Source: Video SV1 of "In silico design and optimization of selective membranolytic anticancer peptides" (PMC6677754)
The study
The authors use a machine learning model and an evolutionary algorithm to design short synthetic peptides, then make them and test what they do to human cancer cell lines, non-cancer endothelial cells and red blood cells.

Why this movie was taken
It follows one designed peptide, AmphiArc2 (20 residues, amphipathic), acting on a single living MCF7 human breast adenocarcinoma cell trapped in a microfluidic chamber. The cytosol is loaded with calcein-AM dye and the cell membrane is stained with a fluorescently labelled EpCAM antibody. One panel, shown in false colour; the scale appears to run from black and blue (dim) through purple and orange to yellow-white (bright), but no key is given, and how the two labels are combined in the display is not stated. A clock is printed at top left, from 0 to 132 s over 403 frames (about 0.33 s per frame). Peptide dose and the exact moment the peptide reaches the cell are not stated. No scale bar is visible in the frames seen.

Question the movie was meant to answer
Do the cell's shape, its membrane and the distribution or brightness of the fluorescence change during exposure to the peptide, and if so, when and where?

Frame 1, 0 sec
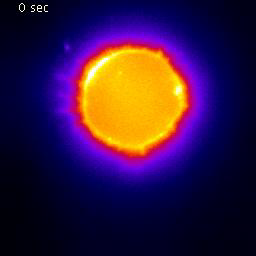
The MCF7 cell is, at the start, a rounded, detached epithelial cancer cell whose plasma membrane still appears to hold its contents in. Live-cell esterases cut calcein-AM into charged calcein, which cannot readily cross an intact membrane, so the strong, fairly even signal across the cell body indicates active esterases and a retained cytosolic pool. EpCAM, a surface adhesion glycoprotein, probably accounts for most of the brighter rim, although the combined display cannot separate the two labels. The rim is uneven, with one long bright arc and a compact bright patch on the opposite flank; these could be EpCAM clustered by the antibody, folded membrane, or, for the patch, dye in a compartment near the surface.

The actomyosin cortex normally holds a suspended cell round, while ion pumps balance its osmotic load. Here the outline is nearly circular with a few small angular corners, perhaps membrane folds or trap contacts, and no large bleb is visible. The surrounding glow is probably out-of-focus light, so it is not evidence of leakage.

Amphipathic peptides are known in other work to insert into lipid bilayers, often favouring anionic cancer-cell surfaces, and to thin or perforate them. The experiment tests whether AmphiArc2 breaks this barrier, which calcein loss, swelling, blebbing or rim disruption would reveal. Whether peptide has already arrived is unknown.

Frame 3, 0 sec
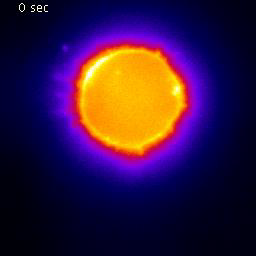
The MCF7 cell keeps its barrier and its shape over this interval of under a second. Its calcein signal stays about as strong and even, and both the bright rim arc and the compact patch on the opposite flank persist. The cell, its surface corners and the small detached speck nearby all shift slightly together, so this is probably passive movement in the chamber or a field shift rather than cortical contraction or swelling.

One refinement to the earlier note: the glow beside the flank next to the bright arc is not purely diffuse, because it contains a few faint projections that keep their spacing as the cell shifts. They may be thin membrane protrusions, such as microvilli or retraction fibres, carrying EpCAM label. They were there from the start, so they are not evidence of a peptide response. Nothing yet shows AmphiArc2 perturbing the bilayer, though it could be absent or bound without making leaks large enough for calcein.

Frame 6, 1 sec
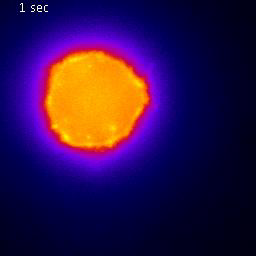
The MCF7 cell is displaced sideways by about a third of its diameter in under a second, and it probably rolls or shifts in depth as it goes. Crawling epithelial cells typically cover only micrometres over minutes, so this is passive rather than actomyosin-driven migration. Fluid flow pushing a loosely held cell is a good candidate, and it could be the peptide solution entering, but the movie does not show that. The detached speck and the thin projections first move the same way as the cell, so a shift of the chamber or field is also possible.

The EpCAM-rich arc and the compact flank patch fade during the move, the speck and projections are lost from view, and several small bright spots appear along the lower margin. A different part of the surface coming into focus would explain all of this; membrane redistribution within a second is possible but less likely. The outline is about a tenth smaller in area and more angular, which is equally ambiguous.

The interior keeps about 95% of its calcein signal, with no local plume outside, so the bilayer shows no detectable breach to the dye yet.

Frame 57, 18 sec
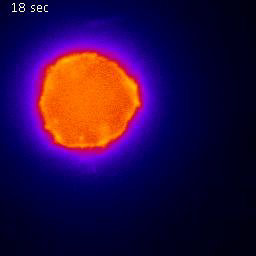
The MCF7 cell loses about a fifth of its interior fluorescence over these 17 s while holding its shape. Its calcein signal falls at a steady 1.2% per second, evenly across the cell, with no sudden step. A constant fractional rate is what photobleaching under repeated illumination would give, although a slow, steady leak through small AmphiArc2 lesions would look similar. The outline grows by only 2-3%, so dilution adds little.

At about 3 s a dim labelled fragment sweeps past the cell, moving more than a cell diameter in a third of a second, and is gone from view by 4 s. It is probably debris or a piece of another cell, and it shows that the chamber is being perfused quickly. That could be when peptide arrives, but nothing marks the peptide. In such flow any dye leaving the cell would be carried away at once, so the absence of a plume argues only weakly against leakage. From about 4 s a faint streak lies beyond the upper margin and stays there; it may be an attached membrane thread or caught material.

The EpCAM-rich rim dims less than the interior, so it stands out more. That could mean selective loss of cytosolic dye, different bleaching rates or a sharper focus after the move. The surface corners persist and no bleb appears, so the cortex and osmotic balance seem to hold.

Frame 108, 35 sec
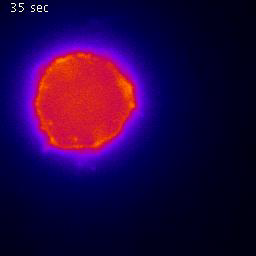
The MCF7 cell keeps losing fluorescence, and now its interior and its rim dim together, each by about a fifth between 18 and 35 s. The EpCAM-rich rim, a few puncta near the lower margin and the patch at the protruding corner stay visible but gain no further contrast over the cytosol. Parallel fading does not point to selective escape of calcein; photobleaching of both labels is the simplest explanation. The labels overlap at the rim, however, so some leakage cannot be excluded.

The loss is gradual, with no abrupt step, at 1.3-1.4% per second. Calcein is small enough to diffuse across a cell within roughly a second, so even a local leak could empty the interior evenly, and escaped dye could be carried away by flow.

The outline grows by only about 4% in area, mostly on the left and lower-left flanks. This may be the first gentle swelling; it argues against marked osmotic swelling or cortical collapse so far. The membrane patch at the protruding corner stays brightest, probably because membrane is folded or EpCAM clustered there.

By 35 s a faint projection appears outside the lower-left corner. It could be a small bleb, a protrusion coming into focus or a local release of material; whether it grows should help separate these.

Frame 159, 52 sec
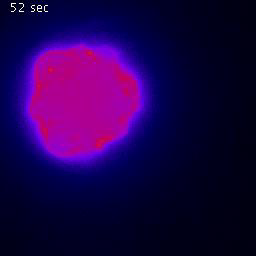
The MCF7 cell is no longer holding its round shape: it swells and pushes out broad, shallow lobes, probably blebs. The upper-right shoulder and lower-left corner begin to move outward at about 39-41 s and are clear bulges by 46 s, then the upper-left shoulder fills out; by 52 s the outline encloses about 15% more area than at 35 s. The faint projection at the lower-left corner therefore probably marked an early bleb.

Blebs form when membrane detaches from the actomyosin cortex, or the cortex weakens, and internal pressure drives cytosol outward. AmphiArc2 pores admitting ions and water would fit; the membrane-lytic peptide melittin makes other cancer cells swell and bleb within 30-60 s (PMC6797111). But the movie does not show peptide, and light damage can also cause blebbing.

The EpCAM-rich rim breaks from a nearly continuous line into separate patches, and the bulges carry little of it, as expected if membrane is stretched or newly unfolded. Some blurring may be focus loss. The cytosol dims faster than before, at about 1.9% per second, but fluorescence summed over the whole cell still falls at only 1.1% per second, as at the start. The extra dimming is therefore mostly dye spread through a larger cell, not evidence of faster leakage.

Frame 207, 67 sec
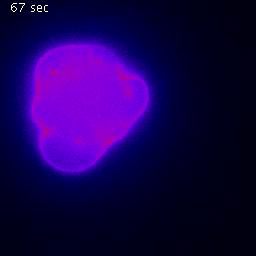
The MCF7 cell is now clearly blebbing. The lower bulge grows steadily from about 54 s into a smooth dome, a second one swells from the right flank from about 57 s, and the upper-right shoulder fills out into a rounded contour. None retracts by 67 s, and the outline gains another 14% or so in area.

EpCAM-rich patches remain at the edges of the lower dome and now lie inside the right one, probably marking where the old surface or cortex sat before membrane lifted away. The domes have thin, even rims, as expected of membrane smoothed by unfolding and lipid flow, and this visible boundary argues against gross rupture. Their dimmer interiors could reflect thinness or few dye-holding organelles.

Steady growth suggests sustained inflow of cytosol or water, which would fit AmphiArc2 pores disturbing osmotic balance, though light damage remains possible. Ordinary blebs in other cells expand for about 10-30 s before a new actin cortex forms, then take 1-2 min to retract (PMC4632591), so absence of retraction is not yet unusual. The cytosol dims at about 2% per second, while fluorescence summed over the cell falls at only 1.2% per second; swelling therefore accounts for most of the faster dimming, and leakage need not have increased.

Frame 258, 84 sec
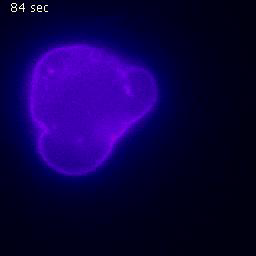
The MCF7 cell keeps inflating its blebs while its loss of fluorescence speeds up. The right bleb grows most, pushing outward into a rounder dome with a sharper upper neck. The lower bleb mainly broadens toward that side while its tip advances little, and the opposite flank bows out slightly and smooths. The EpCAM-rich band at the right bleb's base stays put as the new surface moves away, strengthening the idea that it marks the old surface or cortex. EpCAM is linked to actin through α-actinin in other work (PMC9650829), so cortical anchoring might hold it there.

The cytosol now dims at about 3% per second, and fluorescence summed over the whole cell falls at nearly 2% per second, up from 1.1-1.2% earlier. Swelling merely spreads dye, so it cannot explain the second figure, and the EpCAM-rich patches do not fade faster. Constant illumination would not make bleaching speed up like this either. Calcein is therefore probably leaving the cell faster, which makes a permeable membrane much more plausible than before. Body and blebs dim together, so dye seems to exchange freely between them.

The continuous, taut outline and absence of a plume argue against a large tear. Small AmphiArc2 pores passing ions, water and calcein while trapped macromolecules sustain osmotic inflow would fit, but light damage could also permeabilise the membrane, and cortical pressure could help drive this growth.

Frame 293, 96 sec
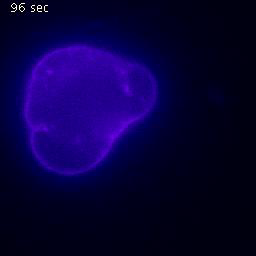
The MCF7 cell keeps swelling, but the expansion has moved to the flank opposite the right bleb. There the body wall and the adjoining side of the lower bleb both advance steadily outward, by more than the cell's slight drift. The right and lower bleb tips barely advance, although the right bleb's upper neck fills out.

The EpCAM-rich notch between body and lower bleb stays almost in place while membrane on either side moves past it, becoming a short inward spur. As with the band at the right bleb's base, this suggests a site still tethered to cortex, with membrane ballooning around it, rather than active infolding.

Cytosolic calcein continues to fall at its fastest, about 3% per second, and the centre is now clearly darker than the rim. Fluorescence summed over the cell falls by about 2% per second, so the accelerated loss persists beyond what swelling or a steady bleaching rate would give, and probably reflects leakage. The outline stays closed and no plume appears, as expected if dye escapes through many small lesions rather than one tear. AmphiArc2 pores with sustained osmotic inflow remain plausible; light damage is not excluded. No bleb retracts, so cortical repair is not evident.

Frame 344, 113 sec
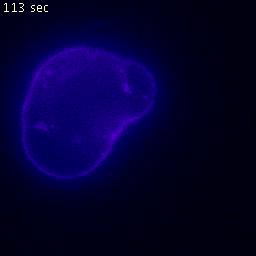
The MCF7 cell loses the constriction between its body and lower bleb, and the two bulges merge into one smooth wall. The notch flattens by about 101 s, mostly early in the interval, and the lower bleb then widens and advances modestly. The right bleb's tip barely moves. A cortical tether probably gave way under sustained internal pressure, whereas the flank between the two blebs stays indented and label-rich, probably because cortex still holds it.

The former spur stays in place as the rim moves outward, first joined to it by a thin strand, then apparently separated. This refines the tether reading: EpCAM spans the membrane, so an isolated patch cannot simply be bare cortex. It may be a fold attached above or below focus, or internalised membrane.

The interior keeps darkening, but its loss slows to about 2% per second as swelling slows too. Most of the mobile dye has now gone: the interior is at about a tenth of its early brightness. Slower loss could mean that little calcein is left, that membrane label above and below focus now dominates what remains, or that lesions are closing. The rim stays closed and no plume appears. Slow swelling with small AmphiArc2 pores still fits, but light damage remains an alternative.

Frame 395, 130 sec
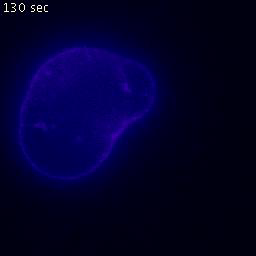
The MCF7 cell has almost stopped swelling. Only the flank beside the former spur still bows outward, slowly and by about 2% of the cell's width, while the internal EpCAM-rich patches stay put, so this is local expansion rather than drift. Both bleb tips and the upper margin barely move, and the label-rich indentation between the blebs persists, probably still held by cortex.

Inflow may be slowing as osmotic and mechanical forces approach balance, or spare folded membrane may be running out, since bilayers usually tolerate only a few percent of true stretch before tearing. No bleb retracts, so cortical repair is still not evident.

The cytosol keeps darkening smoothly. The rim and patches dim too, although surface area hardly grows; that favours bleaching as a contributor, since pores need not remove bound antibody. By 130 s the outline remains closed, without plume or collapse. Sustained blebbing fits small AmphiArc2 lesions, but without an untreated control, light damage remains possible.

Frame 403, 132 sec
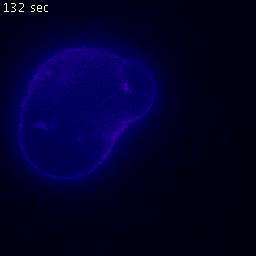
The MCF7 cell does not visibly change over these last two seconds. Both blebs, the label-rich indentation between them and the internal patches keep their places, and small differences along the rim are no larger than frame-to-frame flicker. This is too short to show whether the slow residual expansion has stopped, but no bleb is retracting or bursting.

The movie therefore ends with a swollen, blebbed cell whose membrane outline is still closed, not with a lysed one. A closed outline does not prove an intact barrier, because pores far below optical resolution could pass ions, water and calcein. The order of events is informative. Interior fluorescence was already falling at a steady 1.2% per second by 18 s, before the first bulges at about 40 s, a pace that bleaching alone could set. Whole-cell loss then rose to nearly twice that between about 67 and 100 s, after blebbing was established, and fell back to the early rate by the end. Detectable dye leakage therefore probably followed swelling rather than preceding it, although smaller lesions could have passed ions and water earlier. AmphiArc2 lesions followed by osmotic swelling and membrane-cortex detachment remain plausible, but separating them from light damage would need an untreated cell under the same illumination.

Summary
The MCF7 cell starts round and brightly loaded with calcein, its cortex holding its shape and its EpCAM-labelled membrane forming a closed rim. At about 1 s it shifts sideways, passively. At about 3 s a labelled fragment sweeps past, showing fast flow. Interior fluorescence falls from the start at a steady 1.2% per second, as bleaching would give. The cell stays nearly round until shallow bulges begin at about 40 s. Large blebs then grow at the lower margin (from about 54 s) and right flank (from about 57 s), and none retracts. Between about 67 and 100 s whole-cell fluorescence is lost nearly twice as fast, probably through leakage, while EpCAM-rich patches do not fade faster. Swelling moves to the left flank by 96 s, the notch there flattens by about 101 s, and expansion nearly stops by 130 s. The outline is still closed at 132 s. A plausible sequence is that small AmphiArc2 lesions admit ions and water, trapped macromolecules sustain osmotic swelling, membrane lifts off weakened cortex, and calcein escapes. The movie shows neither peptide nor pores.

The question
Yes, all three change. Calcein-dominated brightness falls throughout the cell to about 8% of its early level by 132 s; cytosolic dimming is fastest at about 80-90 s (3% per second). Until about 67 s, a steady bleaching-like loss plus swelling accounts for the dimming; the faster loss after that needs another cause, most simply leakage. Shape changes from about 40 s and is marked by 67 s, with separate lower and right blebs; by 132 s the lower bleb has merged with the left body wall. The EpCAM-rich rim breaks into patches by 52 s, some of which lie inside the outline at 96 and 132 s. The movie answers what, when and where clearly, but whether AmphiArc2 caused it only partly: peptide arrival is unmarked, no untreated cell is shown, and light damage remains possible. It does not show lysis.

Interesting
1. Detectable dye loss speeds up only after swelling and blebbing are under way. AmphiArc2 might first open lesions that pass ions and water, with calcein escaping once lesions grow or stretched membrane becomes leakier. In pyroptosis, too, ion flux and swelling precede full membrane permeability (PMC6294780). I am moderately sure of the order, because focus changes could alter the collected light. Propidium iodide entry, trapped dyes of several sizes and illumination-matched controls would test it.

2. The projected outline grows by about 70-80% in area between 18 and 132 s, yet stays closed. Bilayers stretch by only about 4% before damage (PMC8371123), so the cell probably unfolds surface reserves, opens membrane invaginations or adds membrane by exocytosis. I am moderately sure, although flattening in the trap could contribute. Confocal volume imaging, membrane-tension probes and exocytosis inhibitors would test this.

3. EpCAM-rich patches stay near the original surface as blebs expand past them, and the left one ends up apart from the rim. They may be cortex-anchored folds or internalised membrane; confidence is low to moderate. Imaging labelled actin and ezrin in z-stacks, with a surface quencher, would distinguish these. Actin markers would also show why no bleb retracts, even though the first persist for well over a minute.

